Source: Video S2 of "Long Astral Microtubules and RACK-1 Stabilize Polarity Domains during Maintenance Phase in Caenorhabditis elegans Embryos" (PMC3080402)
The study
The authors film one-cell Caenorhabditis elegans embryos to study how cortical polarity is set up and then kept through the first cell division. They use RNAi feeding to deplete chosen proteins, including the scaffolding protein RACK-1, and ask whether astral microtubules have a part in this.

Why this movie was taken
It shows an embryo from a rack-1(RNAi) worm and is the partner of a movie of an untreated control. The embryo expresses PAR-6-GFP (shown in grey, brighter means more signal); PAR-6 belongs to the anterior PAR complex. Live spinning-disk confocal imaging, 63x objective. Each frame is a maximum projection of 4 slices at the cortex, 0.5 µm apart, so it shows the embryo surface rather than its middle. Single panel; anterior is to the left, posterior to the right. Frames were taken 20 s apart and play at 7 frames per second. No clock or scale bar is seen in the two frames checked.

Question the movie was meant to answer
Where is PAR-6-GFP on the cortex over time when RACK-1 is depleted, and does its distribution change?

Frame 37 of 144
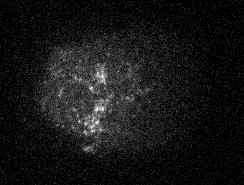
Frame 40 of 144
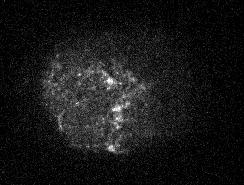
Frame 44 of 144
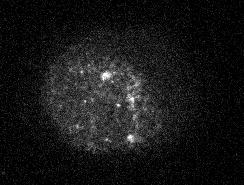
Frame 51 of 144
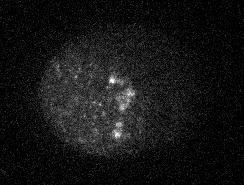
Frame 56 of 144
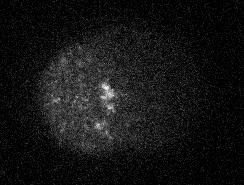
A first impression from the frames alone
The PAR-6 domain edge makes a reversible posterior excursion, then is drawn forward again before cytokinesis. Frames: the PAR-6 haze and its dense clusters lie just short of mid-embryo at 32-33, slip back together to about 70% of visible length by 44-45, pause to about 50, then move forward into a bar by 54-58. The front margin barely moves. Earlier notes report no such excursion in the control. Established: actomyosin flow and PAR antagonism normally hold the edge nearly steady after establishment. Inference: tension drops as pseudocleavage relaxes and the domain is dragged back, then a second contraction restores it. RACK-1 or astral microtubule loss could weaken boundary resistance, but so could embryo-to-embryo variation.

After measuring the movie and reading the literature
Front polarity patch slips backward, then returns
In the one filmed PAR-6 embryo lacking RACK-1, the front-half polarity patch spreads about a quarter of the cell length backward and comes most of the way back before the cell divides; this is real, but it is the result the movie was published to show.

The cause cannot be tested here: myosin, mitotic stage and further embryos were not filmed. The movement itself is real. In the single rack-1(RNAi) PAR-6 movie (1 of 1), with puncta filtered out, the rear edge of the anterior domain goes from about 95 px at frame 33 to about 144 px at frames 45-46, a quarter of the visible embryo in four minutes, and is back to about 115 px by frame 58. Three row bands agree at those times. The margins move far less, and puncta stay sharp at the peak, so drift or refocusing alone does not explain it.

Several measurements temper the first reading. The edge was at 101-107 px at frames 25-31, so frame 33 is a low starting point. Two of three tracked clumps travel with the edge; one hardly moves from frame 40 to 56. The domain therefore stretches as well as shifts, and bulk flow is only about even odds as the whole carrier.

In the one rack-1(RNAi) PAR-2 movie the reciprocal event appears: 107 to 182 to about 140 px. The control PAR-6 movie stays mostly within 126-145 px. The control PAR-2 movie speaks against a purely RACK-1 cause: its edge also retreats, from 127 to about 170 px, and recovers, though a crescent-shaped boundary suggests that focus contributes. Some retreat after pseudocleavage may be normal, and single movies cannot size the RACK-1 effect.

The source paper reports the finding: expansion in 4 of 7 embryos, citing this movie, then correction before furrowing. Figure 1E-H shows it and Figure 1I plots it. The Discussion invokes furrow-directed boundary correction. A review describes both posterior return of anterior PARs and repositioning at cytokinesis as known; the primary correction paper could not be opened.

One detail is not in the paper. The return ends about four minutes before the furrow is first visible (frame 70), and it overshoots: the edge moves back to 144-149 px as the furrow forms. That fits poorly with correction towards the furrow. But it is one embryo, the late edge could follow the furrow groove, and Video S4 does not show it clearly. Verdict: confirmed, and already published in the source paper, with its mechanism untested here.

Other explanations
1. Normal boundary settling after pseudocleavage, exaggerated or simply variable: about 40% as a contributor. For: control Video S3 shows the PAR-2 edge retreating from 127 (frames 13-17) to about 170 (25-37), about 20% of length against 26% here, and returning to 134-144 by 56-64. That is against a rack-1-specific cause. Against the rival: the same-marker control shifts only about 10%, and the paper's grouped A/P ratios differ at maintenance.
2. Focus or geometry: about 10% in the main movie (sharp puncta at peak); higher for S3 and S4, whose boundary bows into a crescent, which also weakens S3 and S4 as evidence either way.
3. Embryo rolling: about 10%. Clumps converge across the width and the S3 polar body moves; a roll alone does not give a long-axis shift in all three row bands.
4. Local binding and unbinding without flow: about 25%. The still clump permits it; the two moving clumps argue against it as the whole story.
5. Whole-embryo drift: under 5%; margins move at most about 12 px.

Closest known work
Nearest, opened: PMC3080402 (source paper), the same event in the same movie, with counts and a plot. Left over: only the continuous trace and its timing.
PMC3785961 (opened; review): in par-2 mutants anterior PARs re-enter the posterior in maintenance phase with posterior-directed flows; displaced boundaries in rga-3/4 zygotes are repositioned to the furrow. Same: both kinds of movement are known. Differs: other genes.
PMC3188577 (Schenk et al. 2010; tried, not openable): known only through citing papers.
PMC3335856 (passages opened; RAB-5): a smaller PAR-6 domain (50% against 59%), the opposite direction; no excursion in the passages read.
PMC10238861 (not opened, abstract only): PAR proteins of both domains move with flow at similar speeds.

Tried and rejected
Edge finder on control Video S1: jumps to internal puncta (x about 90-100) in several frames and bands, so only the other readings were used. Control S3 at frame 48 has one failed band (93). Main edge after frame 98 locks on the embryo margin and was ignored. Clump tracks before frame 40: lost. Video S8 kymograph: dominated by centrosomes and new membrane. Video S6: no sharp edge, viewed only. Searches returned no readable paper on RACK-1 and PAR boundary excursions besides the source.

